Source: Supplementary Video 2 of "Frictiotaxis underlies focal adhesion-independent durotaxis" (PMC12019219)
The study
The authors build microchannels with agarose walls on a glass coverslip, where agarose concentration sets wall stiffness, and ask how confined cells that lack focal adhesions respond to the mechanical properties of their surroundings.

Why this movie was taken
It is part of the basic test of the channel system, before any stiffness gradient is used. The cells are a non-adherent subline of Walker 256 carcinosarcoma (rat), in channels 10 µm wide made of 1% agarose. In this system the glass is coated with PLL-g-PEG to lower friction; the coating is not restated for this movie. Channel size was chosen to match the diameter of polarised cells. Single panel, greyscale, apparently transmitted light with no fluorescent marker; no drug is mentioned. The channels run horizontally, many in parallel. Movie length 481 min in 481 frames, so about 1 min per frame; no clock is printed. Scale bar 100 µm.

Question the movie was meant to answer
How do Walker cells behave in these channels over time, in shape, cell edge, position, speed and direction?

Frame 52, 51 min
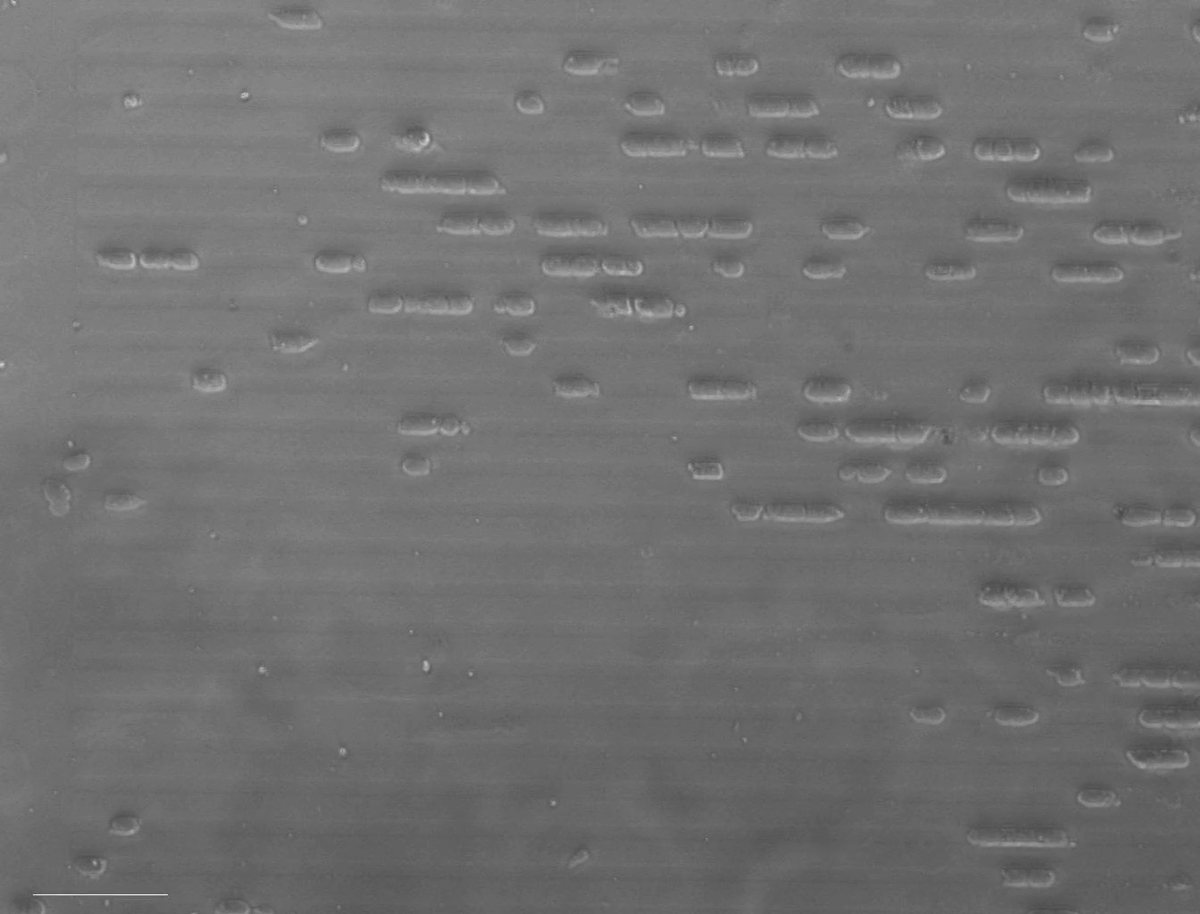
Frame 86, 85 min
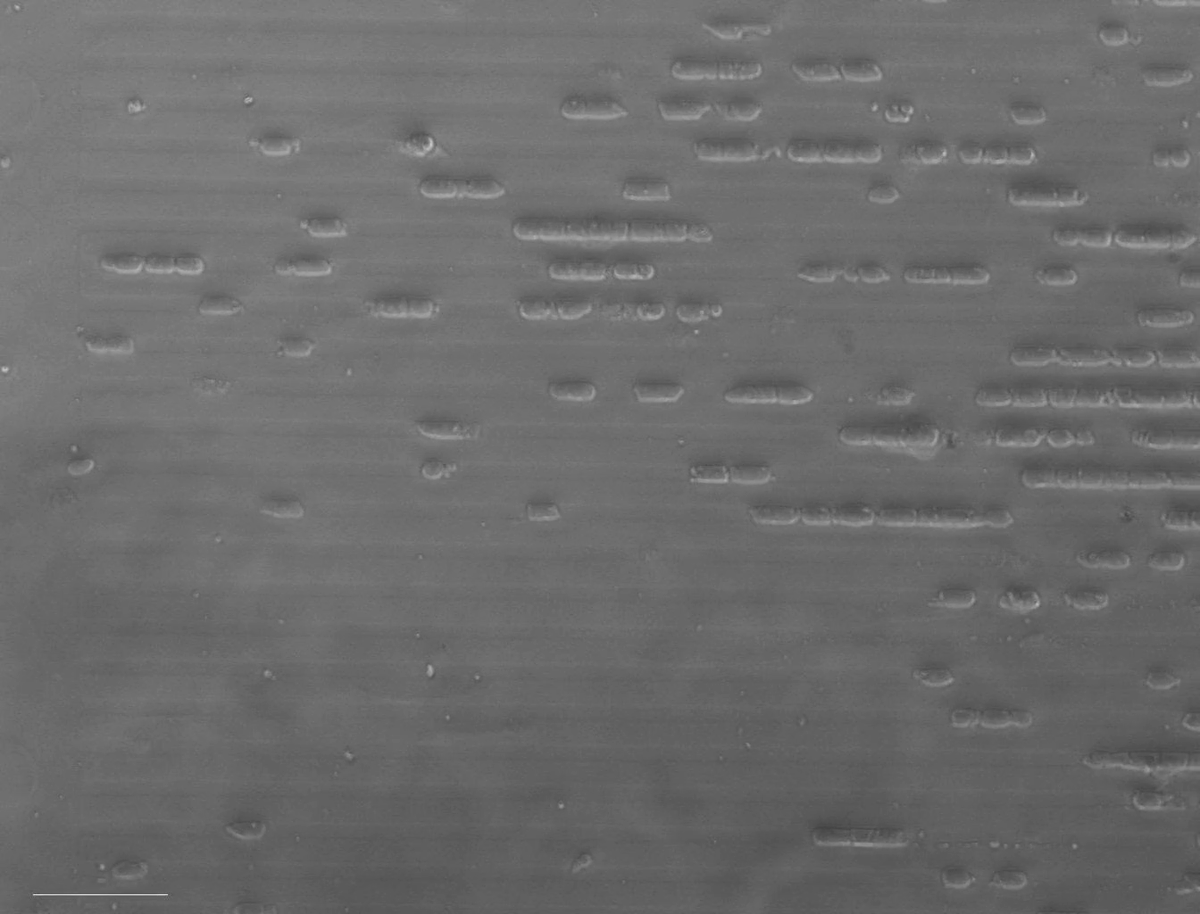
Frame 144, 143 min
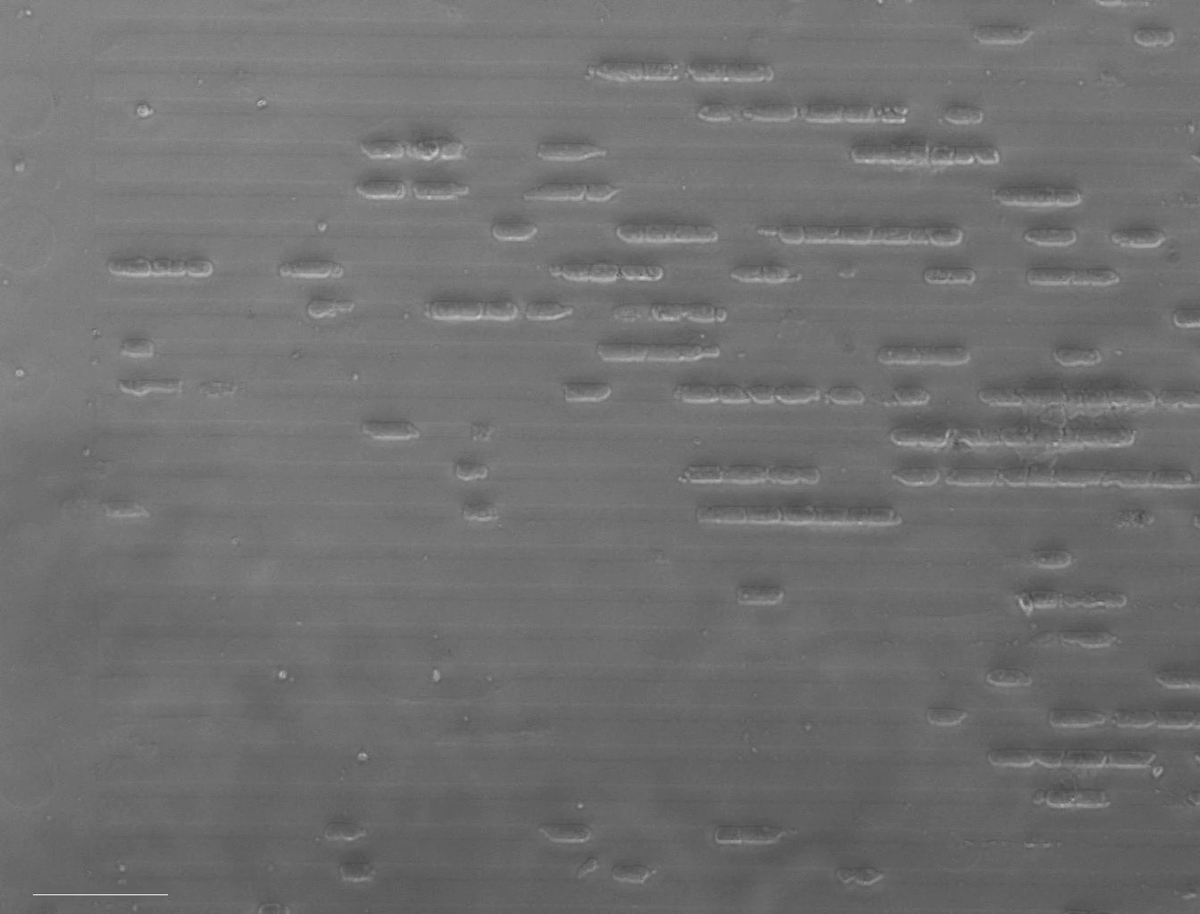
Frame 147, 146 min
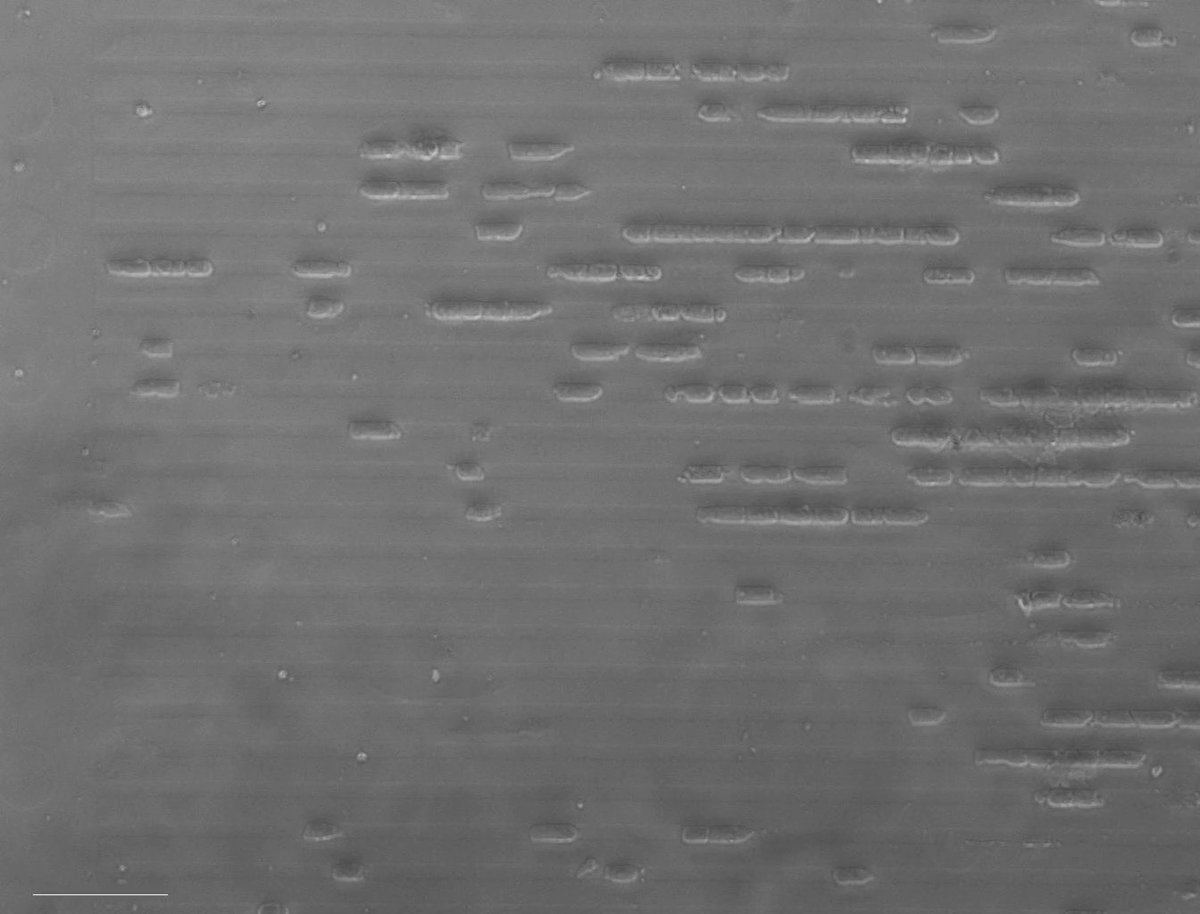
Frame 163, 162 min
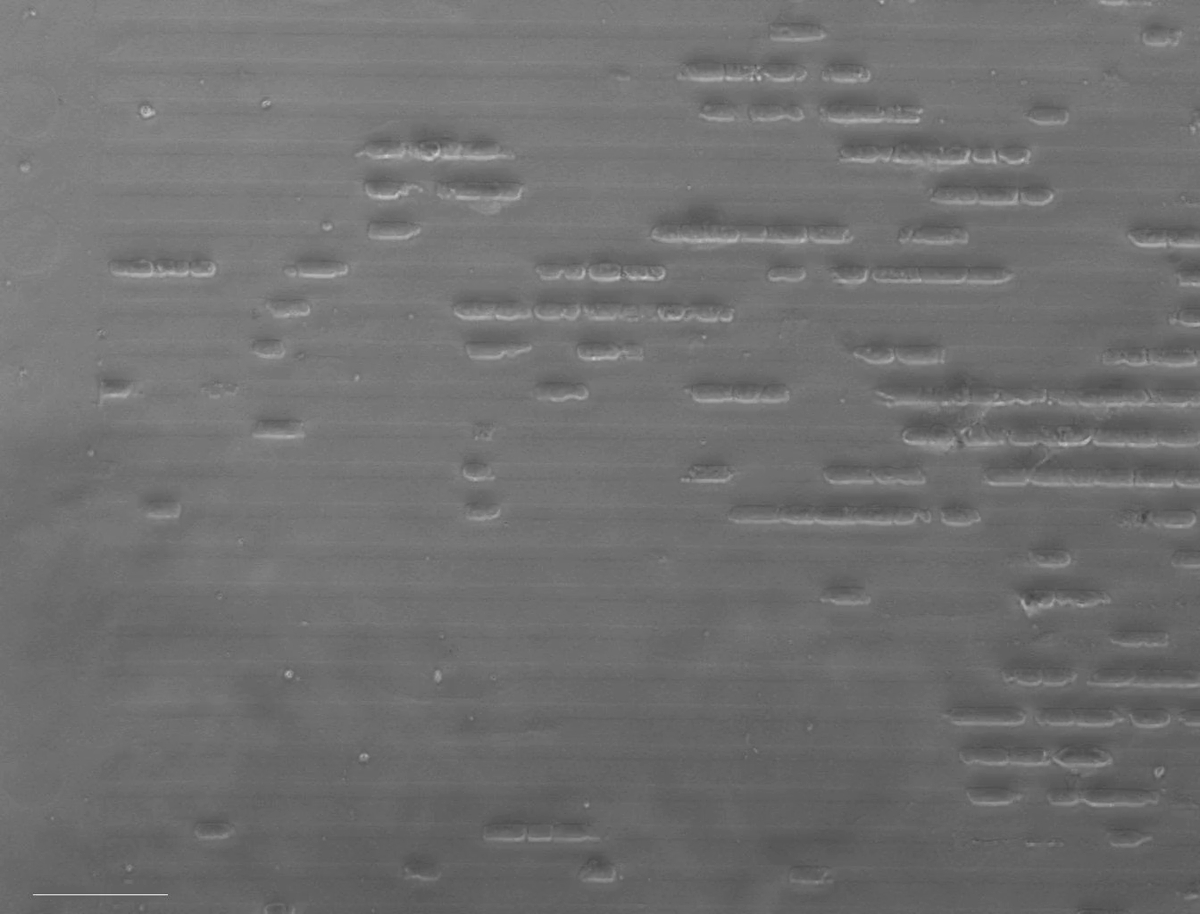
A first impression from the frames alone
A train pressed against a passive remnant bulges out at that spot and sends material across the wall. Seen: from 0 to about 123 min the remnant separates two trains in one channel. The left train's sideways bulge at 82-85 min lies right beside the remnant. The bulge becomes a cap and then a capsule in the channel below by 123-127 min. By 143 min cells cover the remnant position and the row is nearly continuous. The notes attribute crossings to opposing motile cells. Here a passive stop seems enough, so one-sided pushing may generate the sideways pressure (inference). The remnant may also mark a place where the agarose is already lifted.

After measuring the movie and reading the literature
Packed cells slip under gel walls, stop optional
Two cells from a packed row beside a stuck dark remnant slipped one after the other into the next channel, but the bulge began before the row stalled there, and four rows with an open end that were viewed closely also bulged, one of them releasing a free cell into the next channel.

What could not be tested comes first. No rate of crossing at blocked against open trains was obtained (the automatic count failed), and force, gel height and cell polarity inside the trains were not measured. The cause of the crossings is therefore inferred.

Walker cells in these 10 µm channels often pack into end-to-end trains. The first reader saw one train stopped by a dark, fixed remnant, bulging there and sending material into the channel below, and proposed that a passive stop is enough.

The event is real, with changes. The remnant is present from the first frame and shares the drift of a neighbouring spot. The train's tip reaches it by about frame 50 and stalls while the tail closes in. Two cells then leave in turn. The first forms a flat fan at frames 84-90, shows as a bulb in the lower channel at 91 and is free by 97-99. The second repeats this at 121-130 from nearly the same place. The first reader joined these into one event.

The causal reading is weaker. A faint bulge lies under the train at about frames 13-40, before the stall, and it moves with the train. That speaks against an opening fixed in the wall, and against the remnant starting the bulge. In addition, four open-ended groups, chosen because they bulged, were viewed: one released a free cell, one reached the next channel still joined by a neck, and two relaxed without crossing. So a fixed stop is not required. Some results go the other way: both remnant fans completed, and both came after the stall, so a stop may help. In the train that released a free cell, the open tip moved back as the fan grew, which fits cells converging, so opposing cells are not excluded. A second remnant gave no fan in the sampled frames.

The simplest account is that crowded motile cells open the seam between agarose and glass and slip under the wall. The paper's passages and Figs 1 and 2 do not report this; it states that migrating cells do not displace beads and excludes cells in contact, so its single-cell results are not challenged. Supplementary Fig. 2 was not opened. Single dendritic cells lifting 1% agarose are known. New here is only the passage from trains into neighbouring preformed channels, seen in one movie. The next step is to count crossings per train, blocked against open, with labelled agarose in side view.

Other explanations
(a) Fixed stop plus one-sided pushing sufficient (first reader): about 20%. For: remnant does not move and the tip stalls before both large fans. Against: bulge starts earlier; cells lie on the far side; cells inside the train may oppose each other, not excluded. At a second dark remnant (x about 1130) no fan was seen beside it in the sampled frames 180-280, with a short group there, and a train lay over it at 108-116: 0 of 1 further site, a weak negative.
(b) Wall already lifted at this place: about 10% as sole cause. For: transfer 2 reuses nearly the same spot and a small bulge remains between the two. Against: no material in the wall at frames 1-3, and the early bulge moves with the train. A seam weakened by transfer 1 could help transfer 2 (inference).
(c) Active burrowing by a single polarised cell without train pressure: about 5% alone; not tested and may act together with crowding.
(d) Imaging artefact: very unlikely; static spots share the drift, and a cell leaves one row and appears in the next in consecutive frames.

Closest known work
Nearest opened: PMC12307229 (passages): dendritic cells under 0.5-1% agarose must lift the gel and displace beads in it vertically. Same: amoeboid cells deform soft agarose over a surface. Differs: single cells, no preformed channels, no trains, no stop.
PMC4696517 (abstract only): mitotic cells generate pressure and are pushed out of micropillar confinement. Differs: mitosis, single cells, pillars.
PMC12019219 (source, opened): single cells in these channels, no bead displacement; contacting cells excluded.
Left as new: whole cells passing from a packed train into a neighbouring preformed agarose channel, 2 at the remnant and 1 in an open-ended train, described in one movie. Three searches found no such report; a small search.

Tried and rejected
Automatic crossing counts from wall-strip texture: 361 candidates in a check, mostly false because uneven drift before about frame 200 puts cell rows into the wall strips; no rate taken. Phase correlation for drift was unstable; replaced by spot tracking. Tip edge in a check clipped at -7 px. Material crossing right of the remnant at about 112-134 was not used as a control, since that train abuts the plug's far side. A link between two rows at 231-275 was not used, since its direction was not resolved.

